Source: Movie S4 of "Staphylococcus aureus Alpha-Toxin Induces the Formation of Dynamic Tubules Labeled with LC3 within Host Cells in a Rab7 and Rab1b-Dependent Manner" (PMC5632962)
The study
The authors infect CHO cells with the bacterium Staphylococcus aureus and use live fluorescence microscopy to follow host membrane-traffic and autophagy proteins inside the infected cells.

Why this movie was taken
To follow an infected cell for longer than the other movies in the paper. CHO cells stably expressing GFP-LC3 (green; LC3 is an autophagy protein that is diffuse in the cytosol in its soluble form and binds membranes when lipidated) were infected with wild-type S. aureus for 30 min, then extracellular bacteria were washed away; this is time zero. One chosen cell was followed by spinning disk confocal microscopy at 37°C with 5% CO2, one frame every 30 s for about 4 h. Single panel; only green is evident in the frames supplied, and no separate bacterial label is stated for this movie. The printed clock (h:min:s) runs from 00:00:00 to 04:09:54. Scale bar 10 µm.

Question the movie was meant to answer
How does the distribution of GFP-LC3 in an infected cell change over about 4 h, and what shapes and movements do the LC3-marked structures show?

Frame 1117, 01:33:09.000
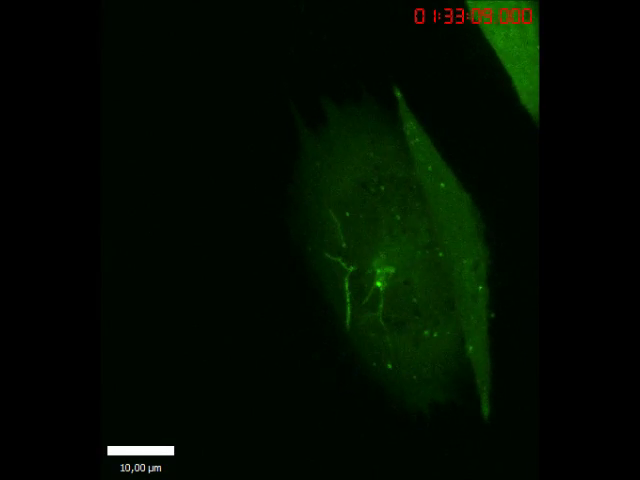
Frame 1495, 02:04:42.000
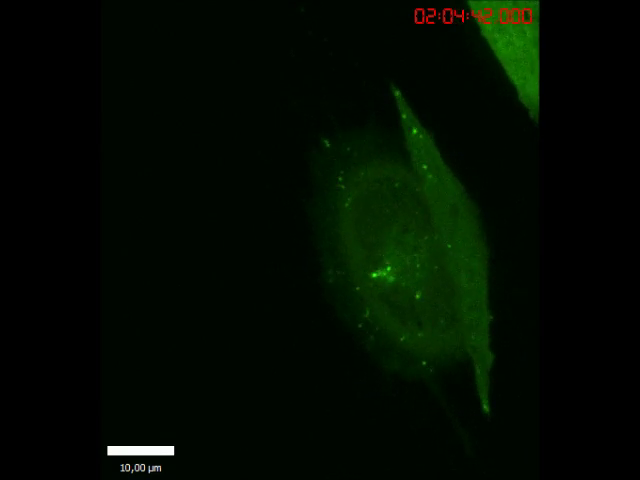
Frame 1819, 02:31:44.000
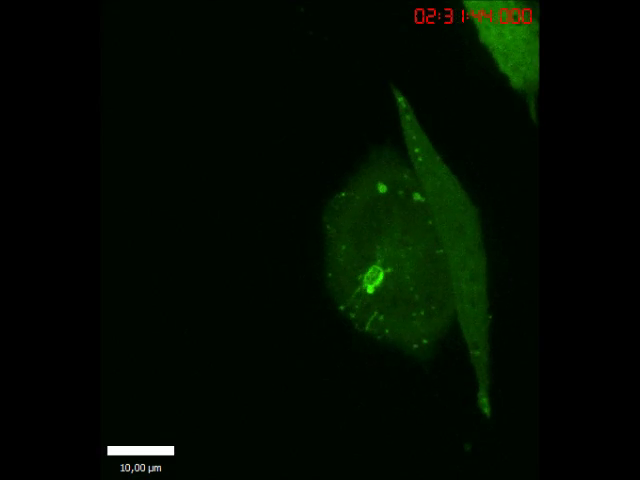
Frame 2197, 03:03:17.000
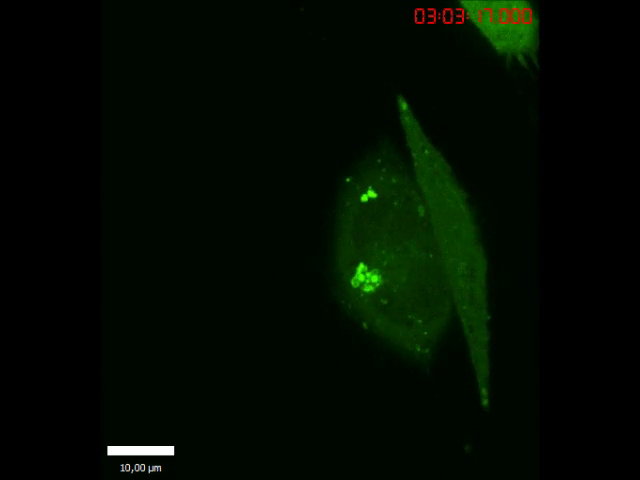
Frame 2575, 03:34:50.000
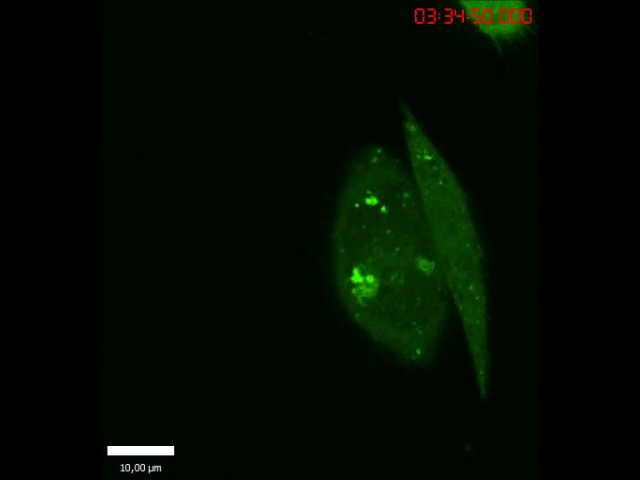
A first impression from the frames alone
A compartment that had dwindled to one spot regains a complete LC3 rim with partitions in about 10 min. Seen: by about 128-136 min only a roughly 1 µm spot with a faint haze remains. The haze then brightens in place, and by about 148-150 min it is a sharp rim about 4 µm long with internal partitions. The cytosolic signal does not rise in parallel. Inference: the vacuole probably persisted without its coat and was re-coated, so LC3 marking would be reversible and repeatable on one bacterial compartment (a cycle of damage, repair or delipidation, then new damage). If so, earlier 'disintegration' was partly loss of coat. Focus change or a new vacuole arriving at the site remains possible.

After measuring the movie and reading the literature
Faded autophagy marker returns beside a surviving spot
In one Staphylococcus-infected cell, an autophagy marker that had nearly vanished from one site returned there over about 12 minutes as a large multi-chambered ring beside a small spot that had stayed lit, but the movie cannot show whether it was the same compartment, a new one, or one that moved into the imaged plane.

What cannot be decided comes first. This is a single-plane movie of one infected cell with no label for bacteria or vacuole membrane, and the loss and return happens once. Whether the old vacuole was recoated, a neighbour was coated, or a vacuole moved into the plane cannot be tested here.

LC3 marks damaged or otherwise disturbed bacterial vacuoles, and the paper used this movie to follow LC3-lined tubules growing from a Staphylococcus phagosome. The first reader saw the main compartment dwindle to a spot and regain a full rim. The change in signal is real: it falls about fivefold between 88 and 131 min and rises about sevenfold by 148 min, while the cell-region median stays flat. Inside a fixed outline the rise is gradual, from haze to a hollow, partitioned body.

The description needs two corrections. The surviving spot is not the seed of the rim. It is a dense body about 0.9 µm wide that remains beside it, while the haze grows around a second, smaller spot. And the event is not isolated: three other bodies become visible, at 138-142, 143-148 and about 187-194 min.

New recruitment is slightly favoured. There is no large refocus by puncta contrast or neighbour edge, and the top-left body brightens nearly fourfold at constant area. But only one of four bodies passes that test. The main body grows from a small filled patch to a hollow ring, as a vacuole rising through the plane would; the dense spot changes brightness and later width; and the measured footprint of this cell plus its neighbour had shrunk by about a quarter beforehand. Vertical movement stays a serious rival.

The same-vacuole reading rests on position and persistent fragments. Against it, the old compartment broke visibly into tubules and beads, and no dark uncoated cavity was found in the gap, though haze could hide one. The damage-repair cycle is untested inference. The other three movies are too short to help.

Fig 8A prints the remnant at 2:00 and the rim at 2:30 but not the interval; the text treats the phagosome as continuously observed, without filaments after about 1 h 50, although tubular pieces reappear at 137-157 min. Repeatable LC3 marking of single bacterial vacuoles is already shown, with labelled bacteria, for tuberculosis (PMC11731705). What remains is at most one weaker example in S. aureus.

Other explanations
1. Out-of-plane vacuole entering the optical section (about 35%). For: single plane; main body changes from small and filled to large and hollow (centre/edge 2.0 -> 0.9), the order of a cap-to-equator pass; several bodies appear within about 10 min; the cell had retracted (cell plus neighbour footprint about 897 -> 679 µm², 117-138 min) and probably thickened; a nuclear outline appears at about 120-125 min; the spot brightened first. Against: footprint nearly flat during the event (679 -> 663 µm²); no large change in puncta contrast or edge gradient; top-left brightens at constant area. These argue against a large global focus step, not against local z movement.
2. A different, previously LC3-negative bacterial compartment gets its first coat (about 30%; counted within recruitment above). For: 3 other bodies become visible without an earlier ring at that place, though each could also have come into plane; Movie S2 shows labelled bacteria without Rab1b beside coated ones. Against: site coincidence.
3. Reassembly of debris or tubules of the old compartment onto the second spot (about 10%). For: spots and tubules persist at the site. Against: signal rises about sevenfold.
4. Bleaching, saturation, splice or display scaling (about 3%). Duplicates are regular sixfold holds; cell-region signal is steady.

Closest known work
Nearest opened: PMC11731705 (passages read). M. tuberculosis vacuoles in THP-1 GFP-LC3 cells: about 70% gain LC3, about 40% of those lose it, and LC3 gain/loss with acidification loss/recovery on a tracked vacuole can repeat as a cycle. It also shows one vacuole becoming LC3-positive shortly after another in the same cell. Same: reversible, repeatable LC3 marking. Differs: bacteria labelled and tracked, other bacterium and cell type. What is left as new: at most one unlabelled S. aureus/CHO example, with the return beside a persistent LC3 spot.
PMC5632962 (source, passages read): LC3 on S. aureus phagosomes and tubules; loss/return not described.
PMC8013776 (passages read): PKCα and LC3 mutually exclusive on S. aureus phagosomes; no LC3 cycle in the passages read.
PMC9604538, PMC10476172, PMC13144738, PMC11939036 (abstract openings only, not opened): LC3 conjugation to damaged or deacidified membranes; possible mechanisms, none tested here.

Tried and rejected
- Dark uncoated vacuole at the site during the gap, by spot-registered averages: none found; haze weakens this negative.
- Global refocus: neighbour texture, puncta contrast and edge gradient show no large step at 135-150 min. Spot width was steady only to 138 min and spot brightness was not steady, so local focus change is not excluded.
- Constant-area test for recruitment: passed by 1 of 4 bodies (top-left); main and top-right grew, right-hand grew by eye only. Early low-contrast areas (top-left before 144 min, top-right at 134-138 min) segment background and are not used.
- Spot fits at 150-153 min (FWHM about 2 µm) are contaminated by the touching rim and ignored.
- Sharpness fall at about 120-125 min follows the disassembly at 88-100 min but may deepen the minimum.
- First attempt to view other movies failed because they were not yet open.
- Not run: fixed-mask profile comparison of all 4 bodies.

